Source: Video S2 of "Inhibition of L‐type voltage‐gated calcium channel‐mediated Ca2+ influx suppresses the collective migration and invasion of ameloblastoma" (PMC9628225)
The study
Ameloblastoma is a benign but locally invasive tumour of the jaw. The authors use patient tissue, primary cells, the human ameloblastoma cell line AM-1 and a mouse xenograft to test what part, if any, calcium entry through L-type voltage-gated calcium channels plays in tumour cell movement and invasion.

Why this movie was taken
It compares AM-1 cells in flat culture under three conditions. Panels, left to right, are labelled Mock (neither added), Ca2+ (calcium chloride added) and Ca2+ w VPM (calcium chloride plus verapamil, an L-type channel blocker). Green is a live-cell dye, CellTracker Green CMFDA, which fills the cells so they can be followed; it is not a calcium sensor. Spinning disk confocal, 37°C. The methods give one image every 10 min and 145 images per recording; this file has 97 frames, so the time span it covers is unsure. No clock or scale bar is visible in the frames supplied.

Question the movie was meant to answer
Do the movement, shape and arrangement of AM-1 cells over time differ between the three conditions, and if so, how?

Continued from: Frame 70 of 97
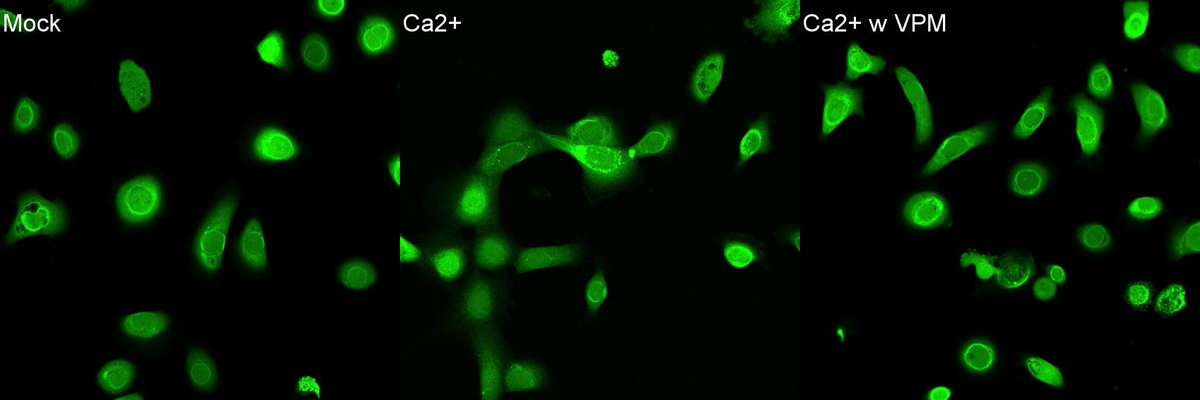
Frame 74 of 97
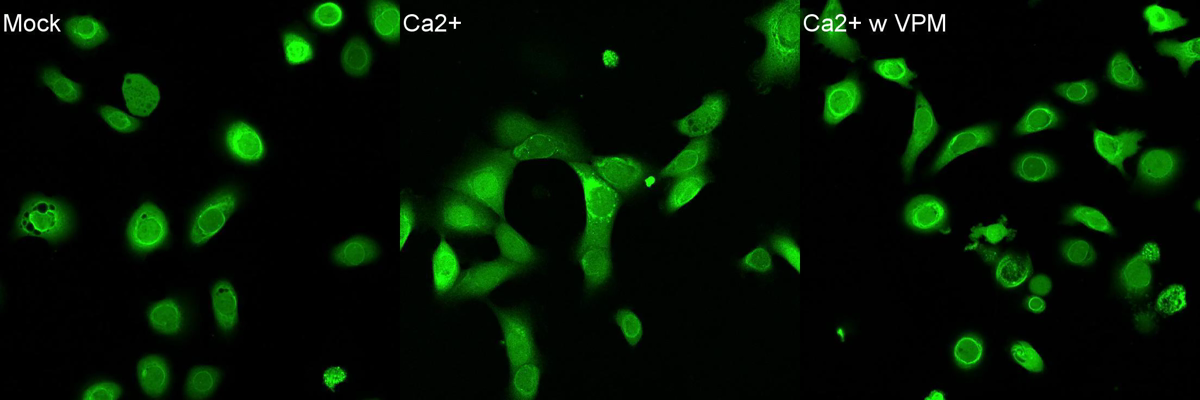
With added calcium, AM-1 cells briefly close their arc into a ring, then reopen it by partner exchange. The end-on cell first reaches a small cell below, which is drawn thin and released. The vesicled cell, already fanning downward, then meets the end-on cell's free tip. By the last image, that cell has let go of the stack and hangs from its new partner. The cells' smooth, concave edges around the gap suggest contractile actin under tension, pulling through probably cadherin-based contacts. A newcomer packs into the left side, while the lowest pair draws away.

The cell on the narrow tip leaves the upper group, yet soon gains two partners: a bright cell slips its trailing follower to dock on one flank, while the vacuolated cell turns onto the other.

Mock cells disperse; two come close near the upper broad cell, without a proven join.

With verapamil, upper-right cells spread and crowd, but most remain distinct; central cells barely travel.

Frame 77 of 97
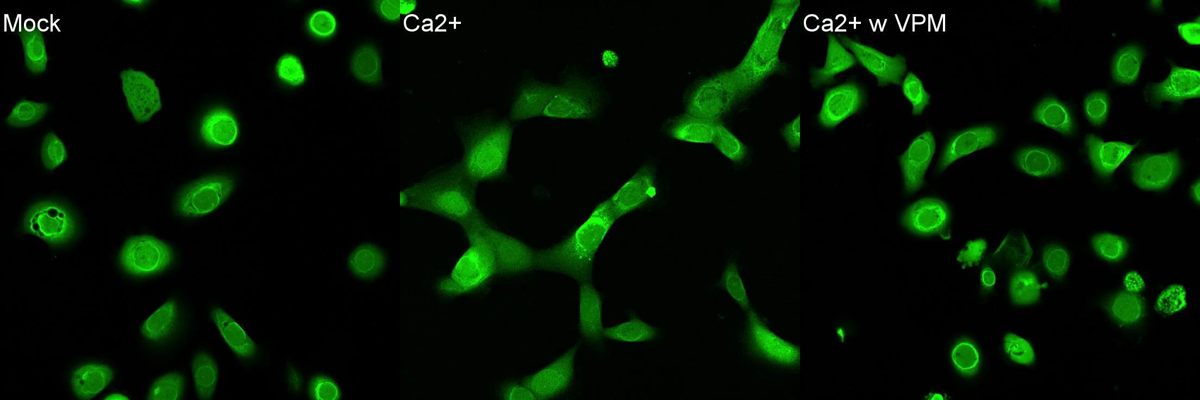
With added calcium, AM-1 cells rebuild the ring through a different contact, then open it on the opposite side. The vesicled cell sends a faint lamella across the gap and joins the left group's pointed cell, while its upper attachment thins to a strand and is lost by the next image. The new bridge holds and the cell swings into line with its neighbour, as expected if tension shifts from an old, probably cadherin-based contact to a new one. A small cell docks beneath the hanging cell, which lengthens; the lower pair's fine tether to the left group is lost, but its upper cell's tip then reaches this junction. Beyond the arc, the large spread cell joins the vacuolated cell's trio, and another pair forms a narrow join.

Mock cells travel and elongate singly.

With verapamil, the sphere beside the punctate cell becomes two-lobed, then is one larger, blebbing body that spreads. This resembles division attempted but not completed, though overlapping daughters cannot be excluded; the cell had not died. Two cells elsewhere spread and crowd beside a small one, so grouping is not abolished. The punctate cell fades abruptly to an angular outline, probably dying and losing dye; central cells shift little.

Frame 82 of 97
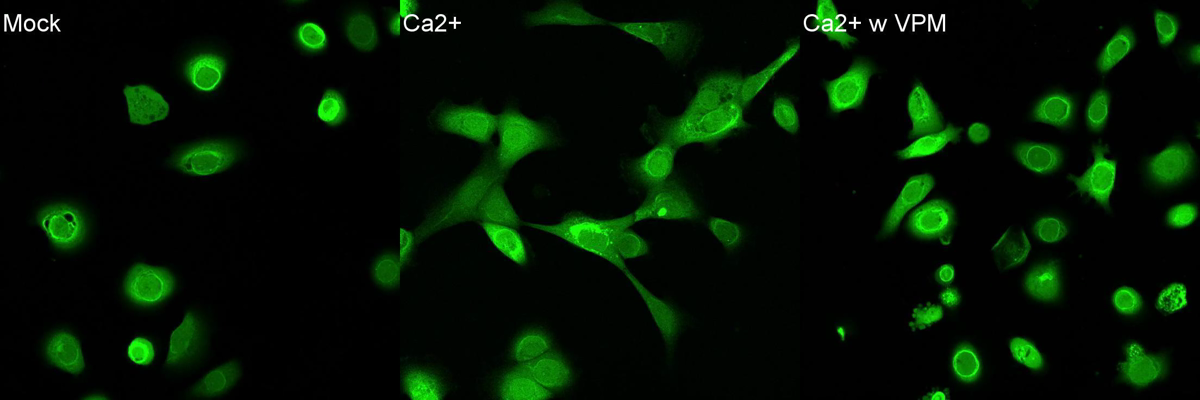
With added calcium, AM-1 cells join the left and upper-right groups end to end through a new partner, while older bonds are stretched or lost. The cell beyond the vesicled one crawls outward on a thinning neck, keeps its hold and, by the last image, reaches a round cell extending from the vacuolated cell's group. The vesicled cell's tie to the left group simultaneously narrows to a strand and the hanging cell draws out into a long tail, consistent with these probably cadherin-based contacts sharing a pull. Its small partner climbs to a flank instead. The left group's top cell stretches away until its neck breaks. The lower-right pair also breaks; the freed cell passes near the new link without a clear join.

Mock cells still reshape and travel singly.

With verapamil, a small upper-left cell shifts down as neighbours crowd into a short file with apparent contacts. Local grouping therefore survives channel block; another cell grows spiky, probably on retraction fibres, while central cells barely move.

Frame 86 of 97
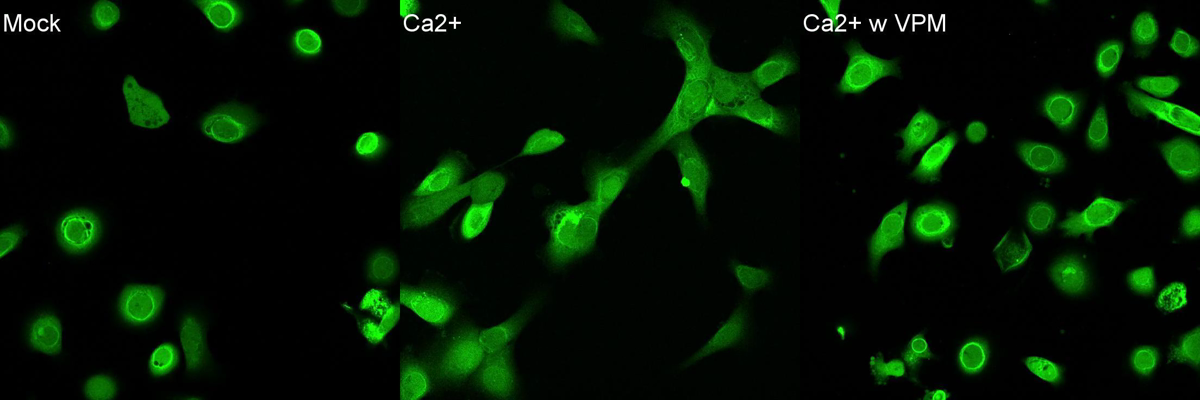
With added calcium, AM-1 cells break two stretched links, then re-thread the chain. The vesicled cell loses its strand to the left group by the next image; the left group's pointed cell rounds up, and the vesicled cell fans out on that side, consistent with tension release and renewed protrusion. Its hanging partner's tail thins for longer before releasing. The round cell meanwhile slips in beside the vesicled cell and becomes the long bridge to the upper-right group, while the previous linking cell ends up hanging from that group. Existing, probably cadherin-based contacts thus carry a chain through partner exchange. The left group's top cell pulls out a very fine tether as another cell docks nearby. Dark vacuoles appear in the vesicled cell, perhaps from fluid uptake.

Mock cells travel singly; a lower pair briefly comes close, then parts.

With verapamil, the spiky cell smooths, elongates and shifts, so that spikiness was reversible. Elongated cells enter side by side at the right edge, and an upper pair stays close; most others barely travel.

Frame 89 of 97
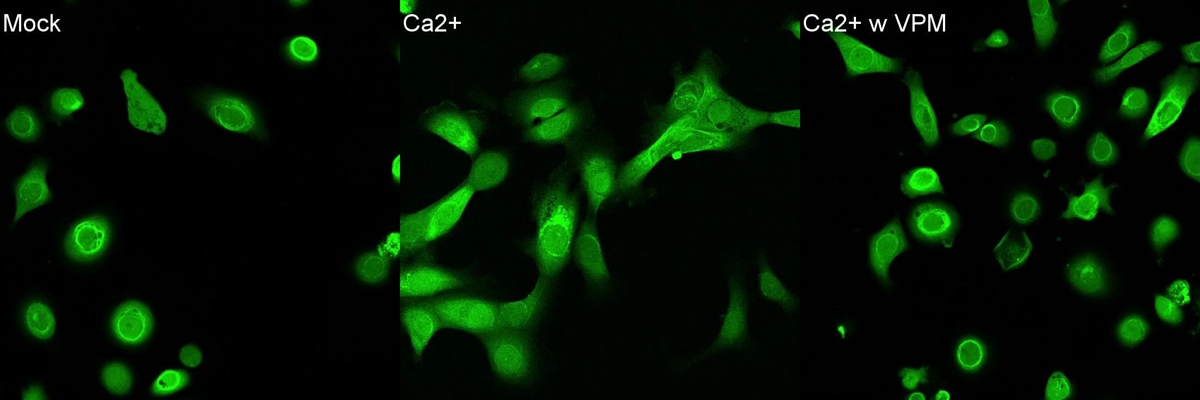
With added calcium, an AM-1 cell now divides while the chain continues to re-thread. The finely tethered cell loses its tether and rounds up, appears as two small spheres by the next image, then spreads as two side-by-side daughters. In other cells, mitotic rounding dismantles adhesions and daughters quickly respread. A round cell with verapamil likewise elongates, splits and respreads, so channel block does not prevent division. It had stayed spherical for about six images, however, against one here, so mitosis may run more slowly with verapamil; two cells are too few to tell.

The lower group's reaching cell joins the vesicled cell, and their smooth, concave bridge holds, as expected for a tension-bearing, probably cadherin-based contact. Meanwhile the link to the upper-right group shortens to a doubtful touch, and its hanging cell pulls in against that group. The left group's top cell fans outward on a narrowing neck.

Mock cells stay single; one elongated cell abruptly rounds.

With verapamil, the upper-left pair separates, its upper cell stretching toward a spread neighbour, while the reversible spiky cell lengthens, then contracts.

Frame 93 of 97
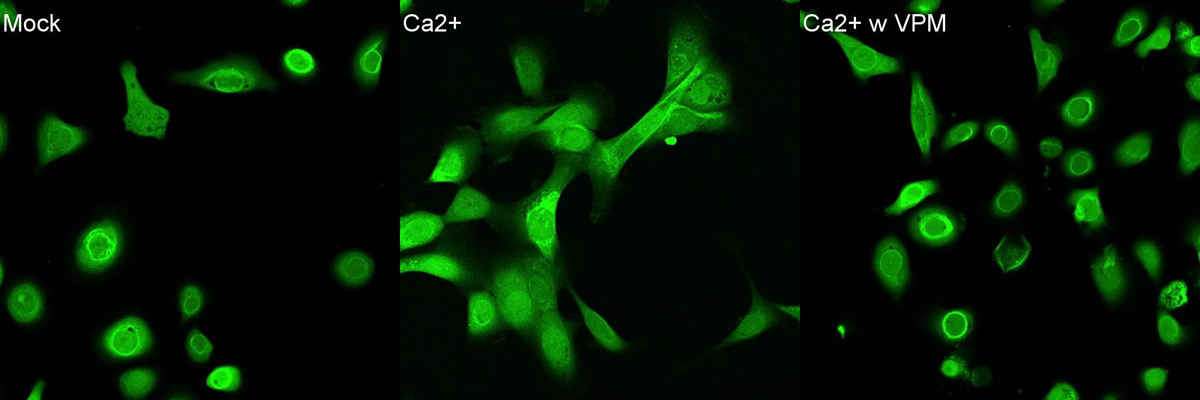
With added calcium, AM-1 cells reconnect the chain as the vesicled cell becomes its load-bearing middle. It extends upward and joins the round cell, which drops its hanging partner, while a cell of the upper-right group restores its own link to the round cell. The vesicled cell then narrows along a smooth, concave edge, as expected if actomyosin tension passes through probably cadherin-based contacts at both ends. It also fans sideways, nearly meeting the left group's top cell, which has drawn back on its surviving neck. The hanging cell stretches to a fine tether at the lower join. The recent daughters elongate and pack beside the round cell, so division does not exclude cells from the group.

Mock cells lengthen or spread singly; one small cell seems to become two, possibly by division, and these stay apart.

With verapamil, a close pair separates, the spiky cell smooths again, and another cell draws away from its rounded neighbour. Most cells still shift little, so shape change persists without comparable assembly.

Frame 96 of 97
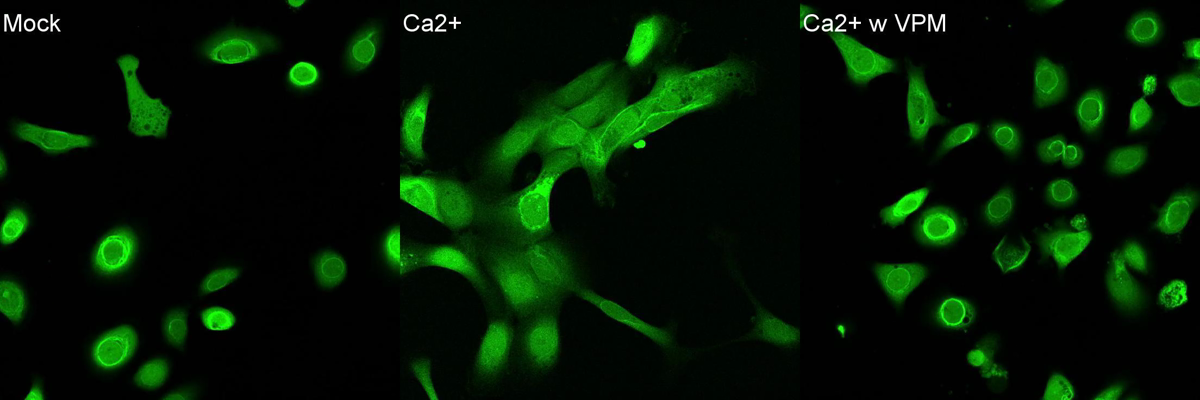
With added calcium, AM-1 cells end the interval in a sheet-like assembly instead of a thin chain. The vesicled cell fans onto the left group and broadens over the lower group, so its narrow lower tip disappears. The left group's neck also widens into a flat contact. Lamellae probably bring membranes together and cadherin bonds spread the join, while smooth, concave edges still suggest shared actomyosin tension. Above, cells close around a small gap, and two newly arrived cells line up with the group. Exchange continues: the left group's former top cell reaches the upper row by a pointed tip, then swings away. The tethered lower cell stretches toward an outlying neighbour, with a faint, doubtful link.

Mock cells elongate or round up singly.

With verapamil, one round cell appears as two small touching cells, probably a division, and another spreads corners. Most barely travel or group, consistent with channel entry supporting motility and assembly, though adhesion and calcium were not measured.

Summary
AM-1 cells crawl by protruding, gripping and retracting, and meet neighbours through contacts that may hold or fail. At frame 1, most cells are compact and single in every condition. With added calcium, a chain of five forms by frame 9. Groups then break and rebuild: an open arc by frame 16, a strand of about ten at frame 40, a ring closing briefly around frames 72–76, and a broad, sheet-like assembly at frame 96. Single links often last only a few frames, so grouping persists through partner exchange. Tapered necks and recoil suggest pulling between cells, probably through cadherin junctions and actomyosin, neither of which was labelled. One cell is apparently enclosed by its neighbour around frames 18–35 and climbs out alive by frame 39. Mock cells crawl and reshape but stay mostly single, even after brief crowding at frame 54. With verapamil, many cells travel little; others spread, touch or divide without building comparable groups. The last frame is blank; 96 images would span about 16 hours at 10 minutes each, an unconfirmed interval.

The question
Largely yes, for these fields. In arrangement, the share of cells in clusters of three or more rises with calcium from about 30% in the first sixteen images to about 75% in the last, but stays below 10% in Mock and near 2–13% with verapamil, although the verapamil field becomes the most crowded. In shape, calcium-treated cells elongate and flatten together; the others stay mostly compact. In movement, Mock cells start fastest (about 1.2 cell diameters per five images) and slow to 0.8; calcium-treated cells rise from 0.6 to 0.9; verapamil cells rise only from 0.25 to 0.5. Calcium therefore does not simply speed cells up, and verapamil slows them below Mock, so it does more than cancel the added calcium. This fits L-type entry supporting motility and grouping. Companion recordings agree: calcium raises a GCaMP7 cell's signal nearly threefold, but not in a verapamil-treated one, and primary cells form compact islands that spread and merge, whereas CACNA1C-silenced cells stay loosely scattered. One field per condition and no verapamil-alone control limit the conclusion.

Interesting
1. *Groups persist while bonds turn over.* Calcium-treated cells swap partners, and strained necks recoil when they break (frames 20, 41, 62). Junctions may transmit force yet allow rearrangement. I am confident of the exchange, less of the mechanism. Image tagged E-cadherin and myosin, cut necks by laser, and block each.

2. *Crawling and cohesion can separate.* Mock cells crawl without joining, while crowded verapamil cells touch without assembling despite added calcium. Channel entry might stabilise contacts as well as aid movement. Confidence is moderate, as verapamil has other targets. Measure contact lifetimes at matched density and speed, with and without CACNA1C.

3. *One cell inside another, then out.* The figure resembles entosis, which in other cells uses cadherins and actomyosin (PMC12524069), can end in live release (PMC9102690) and depends on calcium entry through Orai1 (PMC10190626). Confidence in enclosure is good but rests on one plane and one pair. Take z-stacks with membrane markers, and count such figures with L-type channels blocked.

4. *Rounding may last longer with verapamil.* Five verapamil cells stay spherical for about 6 to 20 images; two then apparently divide and three re-expand without proven division (frames 23, 35, 76). Dividing cells with calcium or in Mock are round for only one to three. Entry block might delay mitosis or loosen adhesion. Confidence is low. Track chromosomes.

